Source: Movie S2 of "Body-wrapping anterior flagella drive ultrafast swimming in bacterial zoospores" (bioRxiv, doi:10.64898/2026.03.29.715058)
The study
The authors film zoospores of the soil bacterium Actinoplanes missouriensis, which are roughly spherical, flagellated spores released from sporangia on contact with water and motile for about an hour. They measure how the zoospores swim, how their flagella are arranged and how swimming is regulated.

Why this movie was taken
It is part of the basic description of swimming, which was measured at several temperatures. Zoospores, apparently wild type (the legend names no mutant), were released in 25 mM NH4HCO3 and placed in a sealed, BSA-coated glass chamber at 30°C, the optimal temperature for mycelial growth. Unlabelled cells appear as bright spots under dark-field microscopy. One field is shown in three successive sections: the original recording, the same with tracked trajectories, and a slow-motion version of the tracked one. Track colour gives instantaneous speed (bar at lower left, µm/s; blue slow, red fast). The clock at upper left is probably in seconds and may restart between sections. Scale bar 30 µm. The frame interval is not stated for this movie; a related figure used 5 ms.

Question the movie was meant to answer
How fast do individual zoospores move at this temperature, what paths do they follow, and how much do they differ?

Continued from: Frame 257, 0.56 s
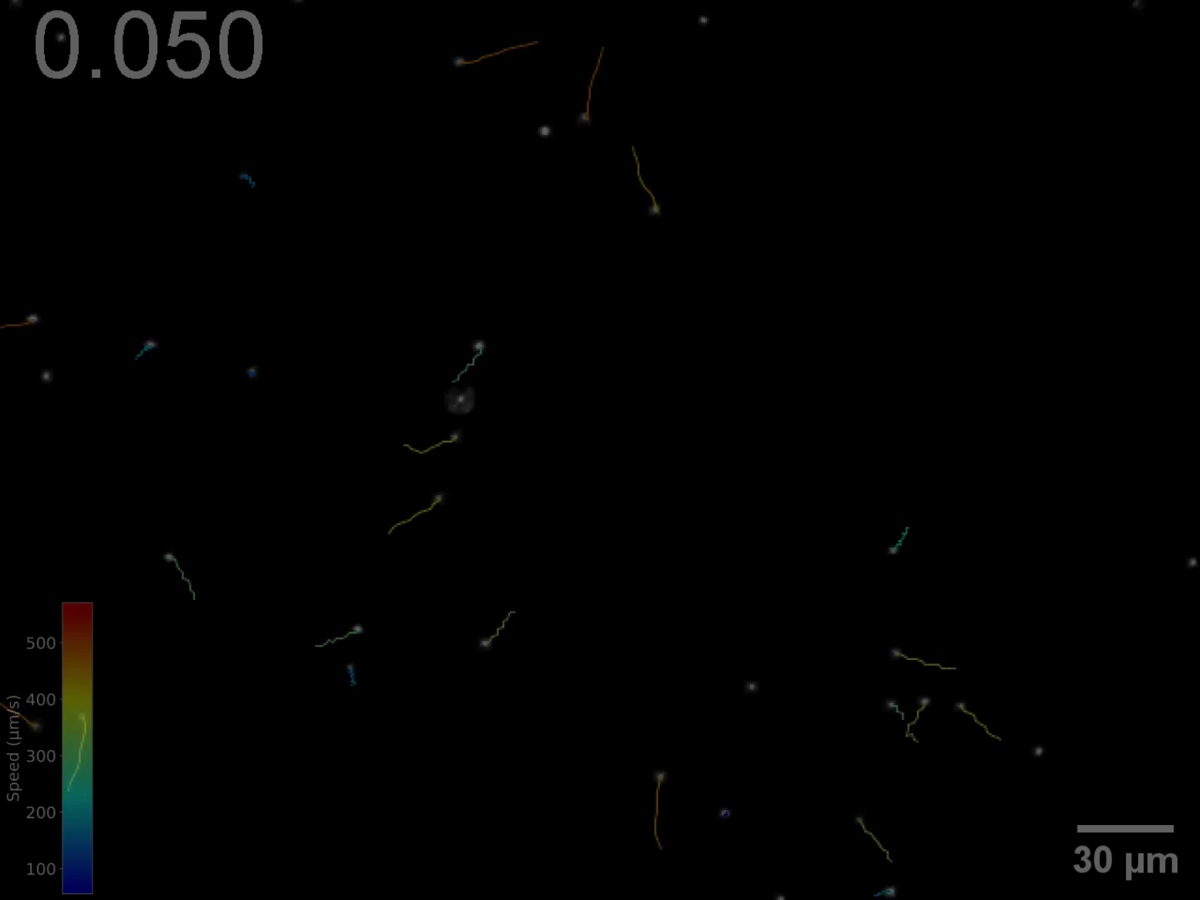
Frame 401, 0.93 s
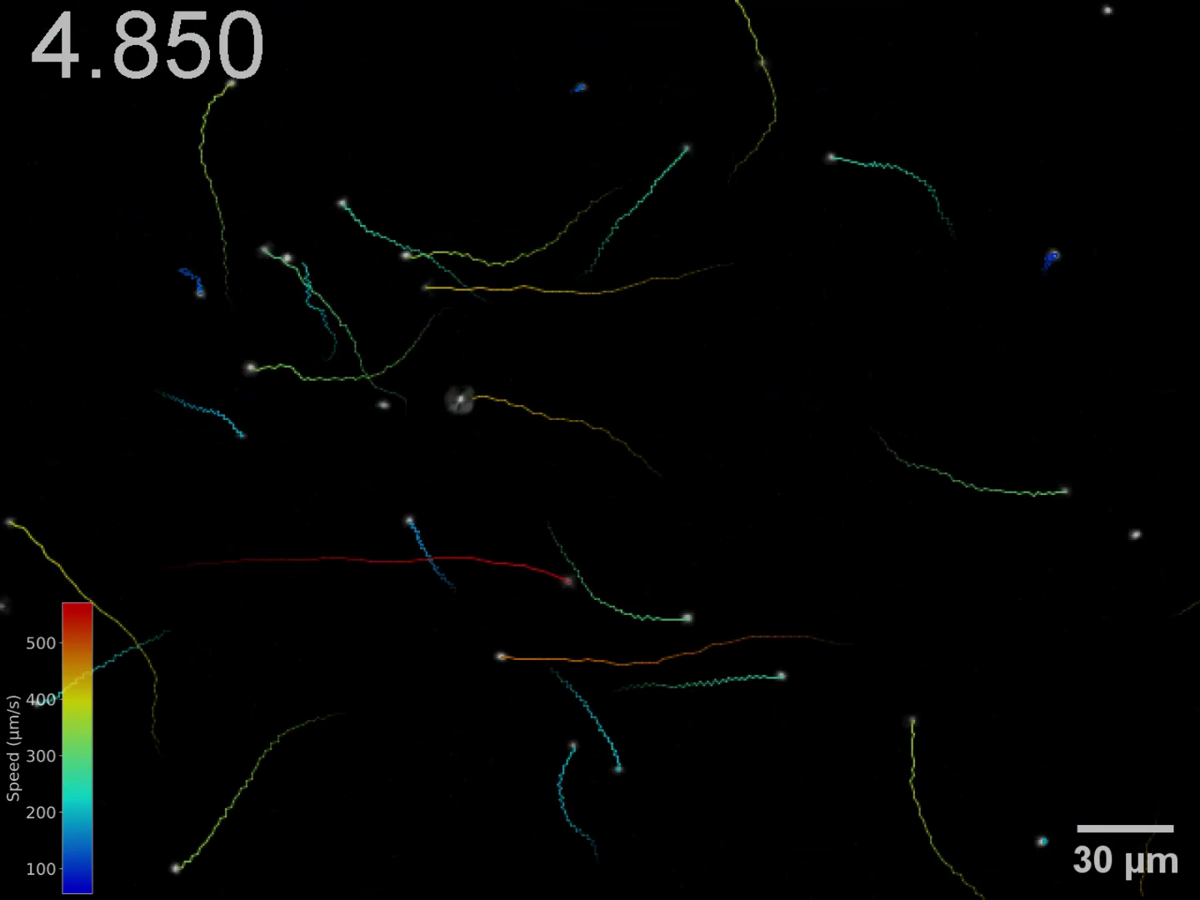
The zoospores sustain widely different speeds over almost 5 s, with no sign of population-wide slowing. Trails span roughly 250-500 µm/s for most cells, above 500 µm/s for a few, and about 100-200 µm/s for a slow minority. The fastest leaves a nearly straight trail about 125 µm long, so its thrust is steady and well aligned.

Other cells bend left or right, and some trace S-shapes, U-turns or sharp corners. Bends of both senses could come from drag near the upper and lower glass, but S-shapes within one path are better evidence that flagellar thrust changes direction during swimming. Many slower cells zigzag quite regularly while advancing, which favours body wobble over localisation error; a few curl within several micrometres, probably with poorly coordinated thrust or partial tethering.

Each trail carries one colour along its length and keeps it while the cell's pace varies, so the colour behaves as a value for the whole track. One trail roughly 70 µm long is coloured near 100 µm/s although its cell advances at about 330 µm/s, so colour alone can misstate a cell's speed.

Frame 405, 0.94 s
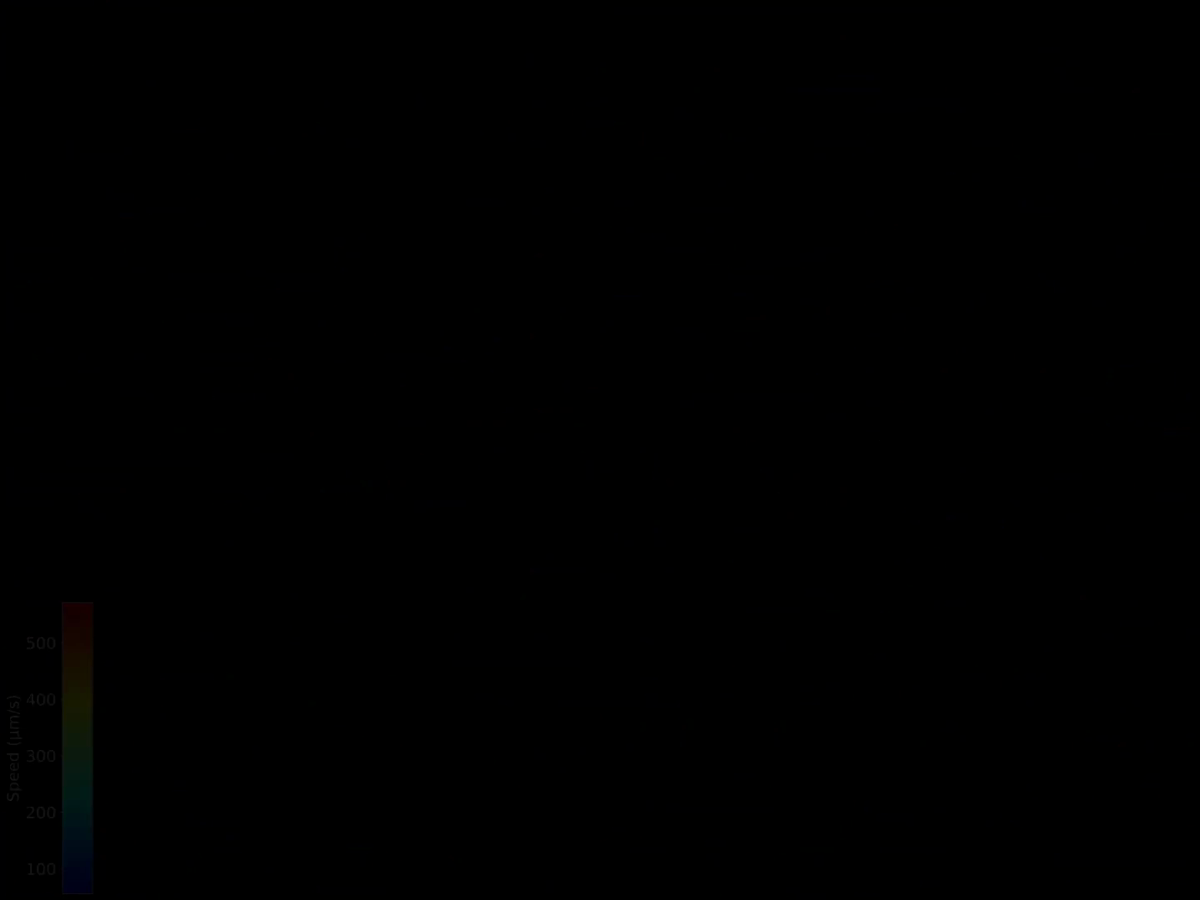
The zoospores are out of view because the picture has faded almost to black between sections, leaving only a faint speed scale. This is an editing break, not a loss of motility. The last evidence of their behaviour is still the fast, uneven swimming at 4.85 s on the clock.

The slow-motion section should replay the same swimming, not later behaviour. It may show whether a cell slows before a sharp turn, as a motor pause or switch would predict, and whether the zigzags recur regularly enough to be body wobble driven by the flagella.

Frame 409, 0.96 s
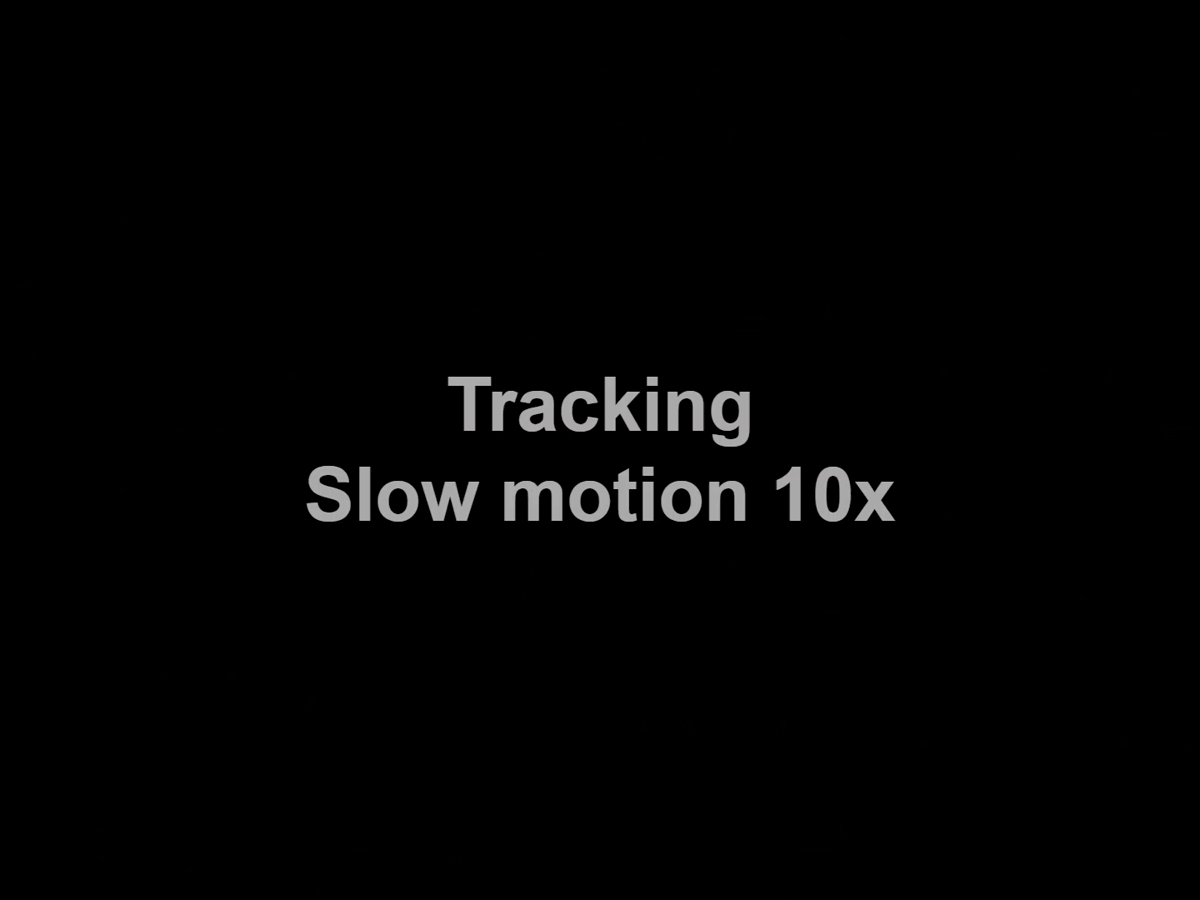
The zoospores are out of view behind a title card announcing tracking slowed tenfold, so this interval says nothing new about their motors, speeds or paths. Slower movement in the next section will be a playback effect, not fatigue or a falling ion gradient. A cell swimming at 400 µm/s will appear to cross the field at about 40 µm/s, while the speed scale should still give its real speed.

The slowing helps because these cells cover their own body length, probably one to two micrometres, within several milliseconds, so a brief motor pause or reorientation is easily missed at normal speed. It cannot add time resolution beyond the original recording, however, and pauses shorter than the camera interval will stay hidden.

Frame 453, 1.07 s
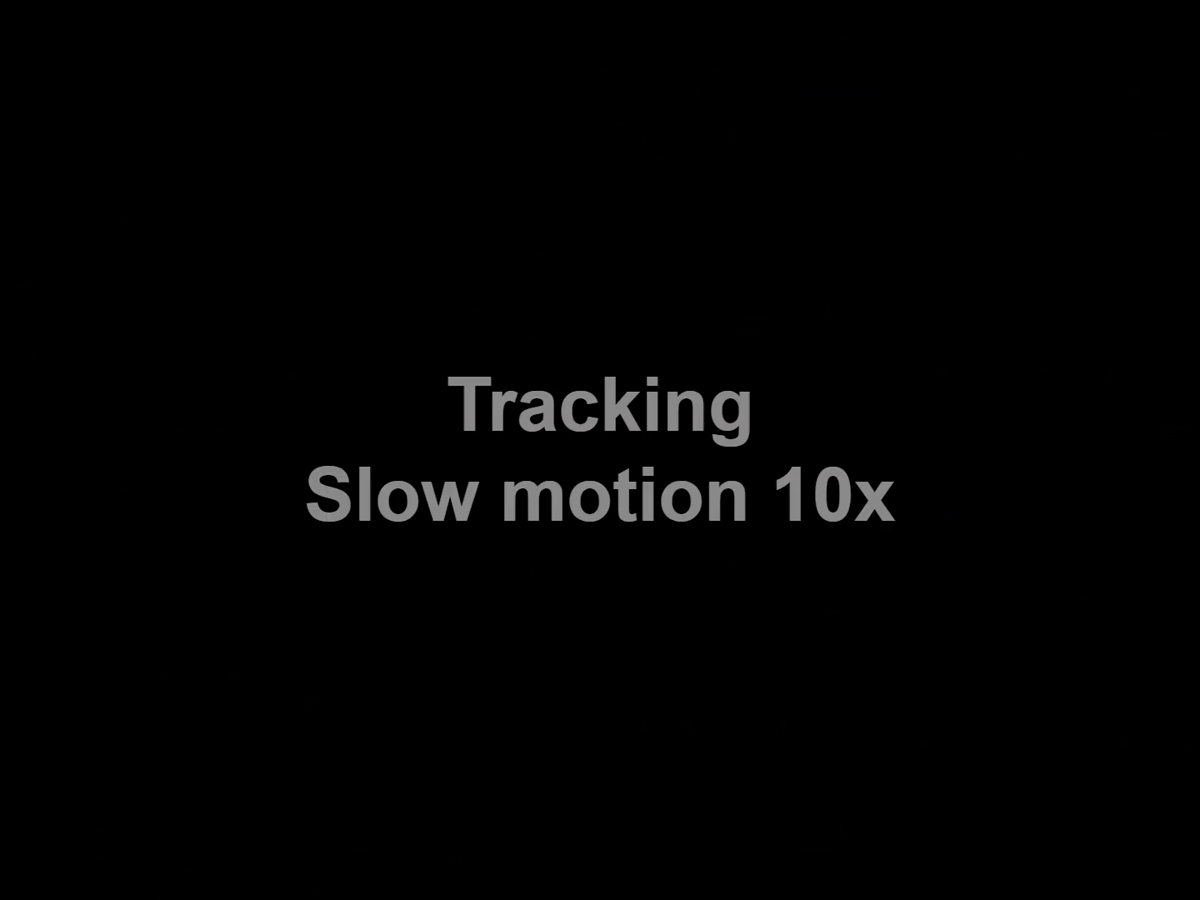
The zoospores are still out of view behind the slow-motion title card, which has come up fully and is now fading out, so this interval adds nothing about their motors, speeds or paths. The last evidence of their behaviour remains the fast, uneven swimming at the end of the real-time tracked section, and the blank interval says nothing about stopping or settling.

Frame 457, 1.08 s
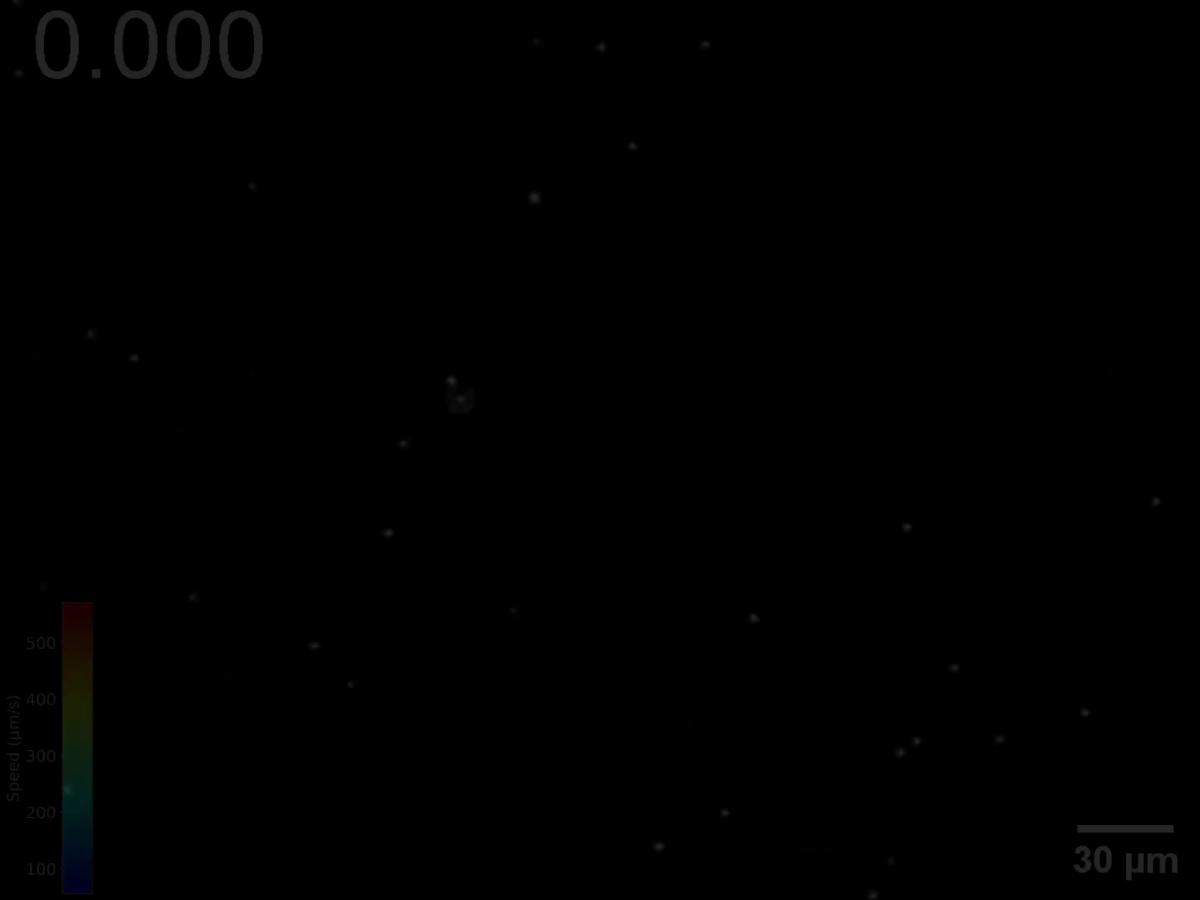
The zoospores are back in view at the very start of the recording, before any movement can be measured: the clock has restarted at 0.000 and no cell has a trail yet. Some two dozen or more are again dispersed through the field, dim only because the picture is fading in. One lies about 6 µm from the fixed central particle, matching the close pair in the opening frame. This supports reading the section as a replay of the same swimming, so the cells have not recovered, aged or regrouped.

That neighbour is a useful test. If it is a free swimmer at the 250-500 µm/s typical of this population, its flagella should carry it one to three micrometres every 5 ms, if that was the camera interval, and clear of the particle within a few tens of milliseconds. Lingering would instead suggest weak thrust, a pause or brief attachment.

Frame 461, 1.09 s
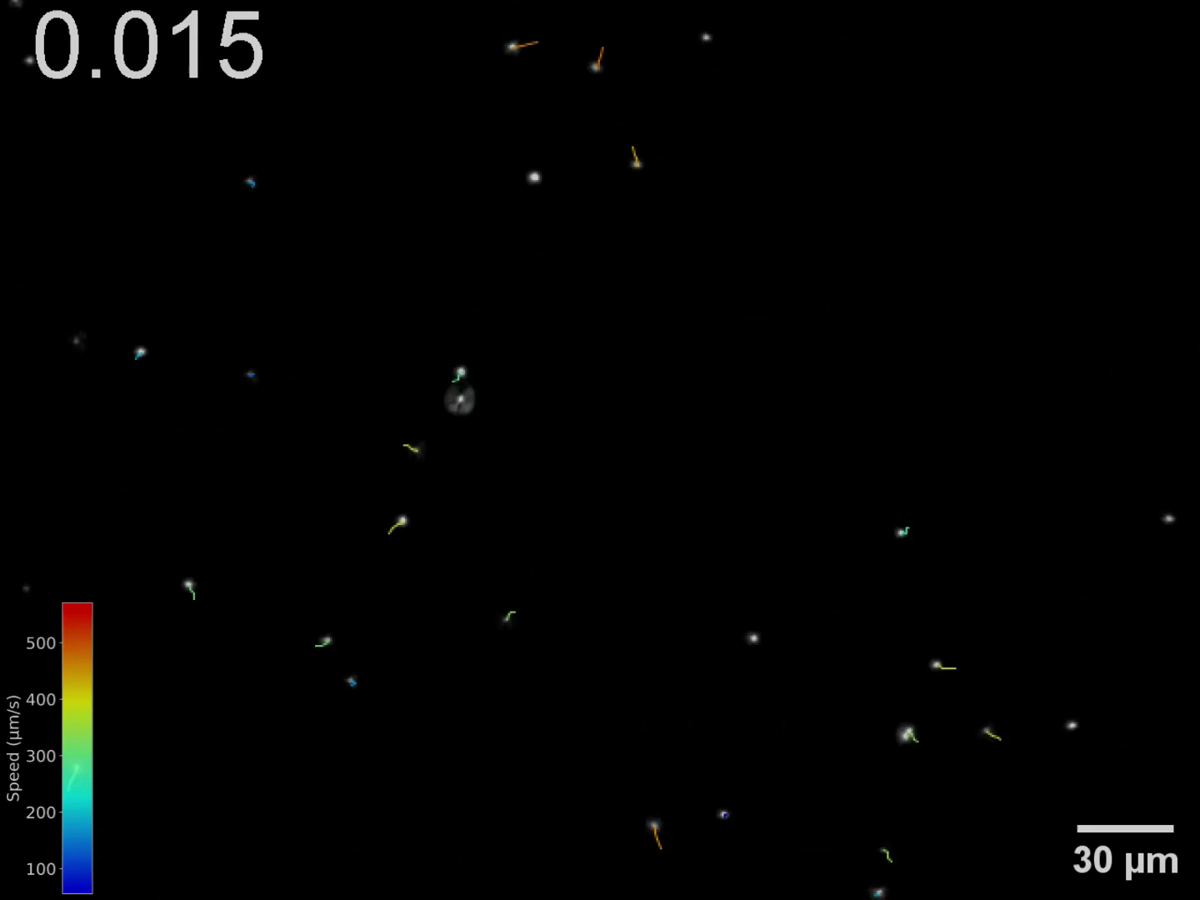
The zoospores already show their full range of speeds within 15 ms by the clock. The fastest have each advanced about 6-8 µm along nearly straight paths, roughly 400-550 µm/s, so their flagella are delivering steady, well-aligned thrust. The neighbour of the fixed particle has swum directly away by about 4 µm, near 250-290 µm/s. It is therefore a free swimmer passing by, not an attached or paused cell.

Several slow zoospores have net displacements of only about 1 µm, less than their coloured speeds of around 170 µm/s would give on a straight path. They are probably wobbling in place or swimming in depth, with localisation error adding to the apparent speed.

Several untracked cells have also moved about 6-7 µm, so missing tracks do not mark weak swimmers. Two cells that started some 6 µm apart now nearly overlap, probably a chance crossing.

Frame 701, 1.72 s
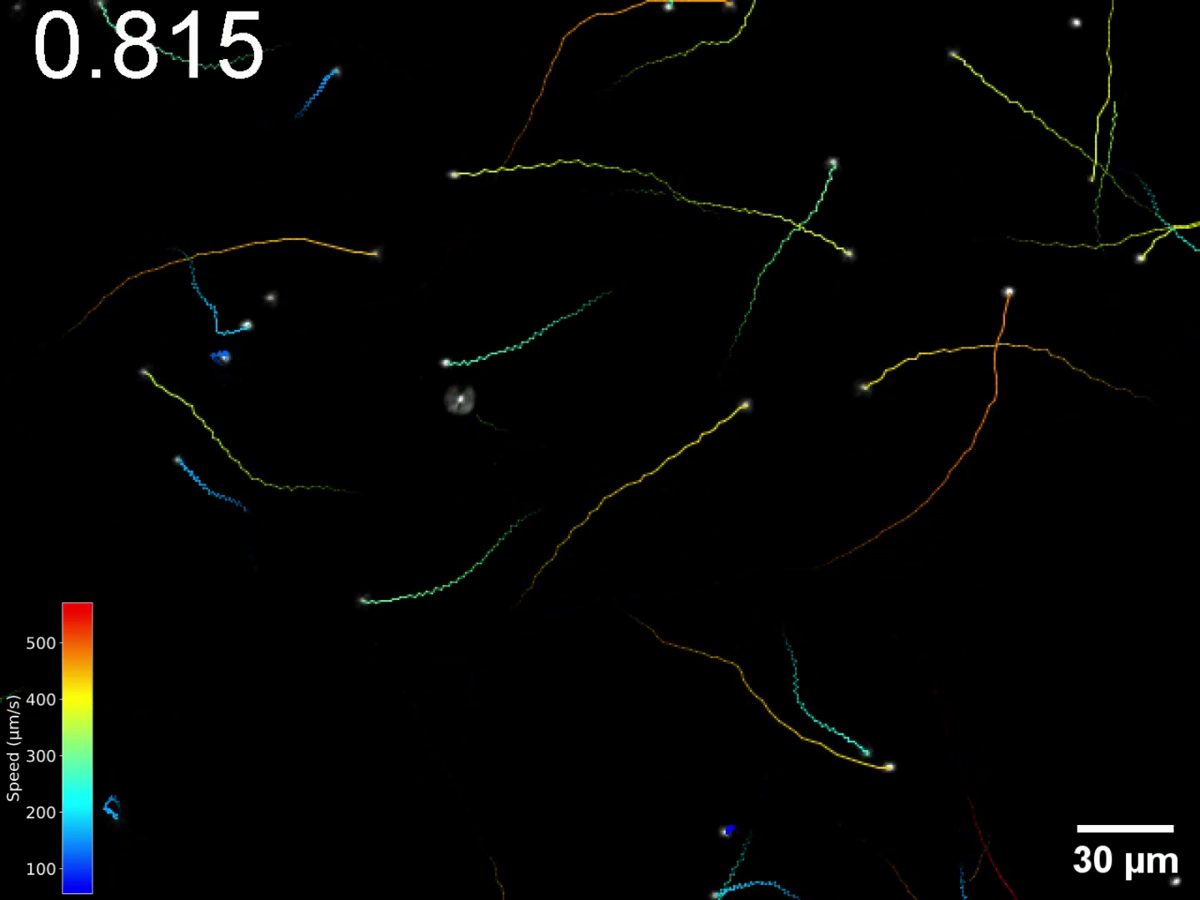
Each zoospore holds its own speed, so the wide spread reflects lasting differences between cells rather than everyone alternating between fast and slow. The fastest covered about 75 µm in each 0.13 s of clock time, near 550 µm/s, even while its path curved gradually through roughly a right angle. It therefore steers under thrust, with no sign of a long pause. Another crept steadily at about 120 µm/s net for over 0.6 s. It stayed in view, which argues against steep swimming in depth and for truly weaker propulsion.

Slower cells zigzag every few micrometres, whereas the fastest weave gently over longer distances. The apparent sideways rhythm is fastest, at some 80-90 per second, in cells near 250 µm/s and slower in quicker ones, down to about 40. That is what a camera taking one picture every 5 ms would show if wobble sped up with swimming, because faster wobbles would be undersampled. The bodies of fast cells may therefore wobble too, so a smooth track does not prove better-aligned thrust. One slow cell looped within about 10 µm, then left, so it was not permanently tethered. Two cells stayed within some 5-8 µm for long stretches; their motors may be weak or their bodies partly attached.

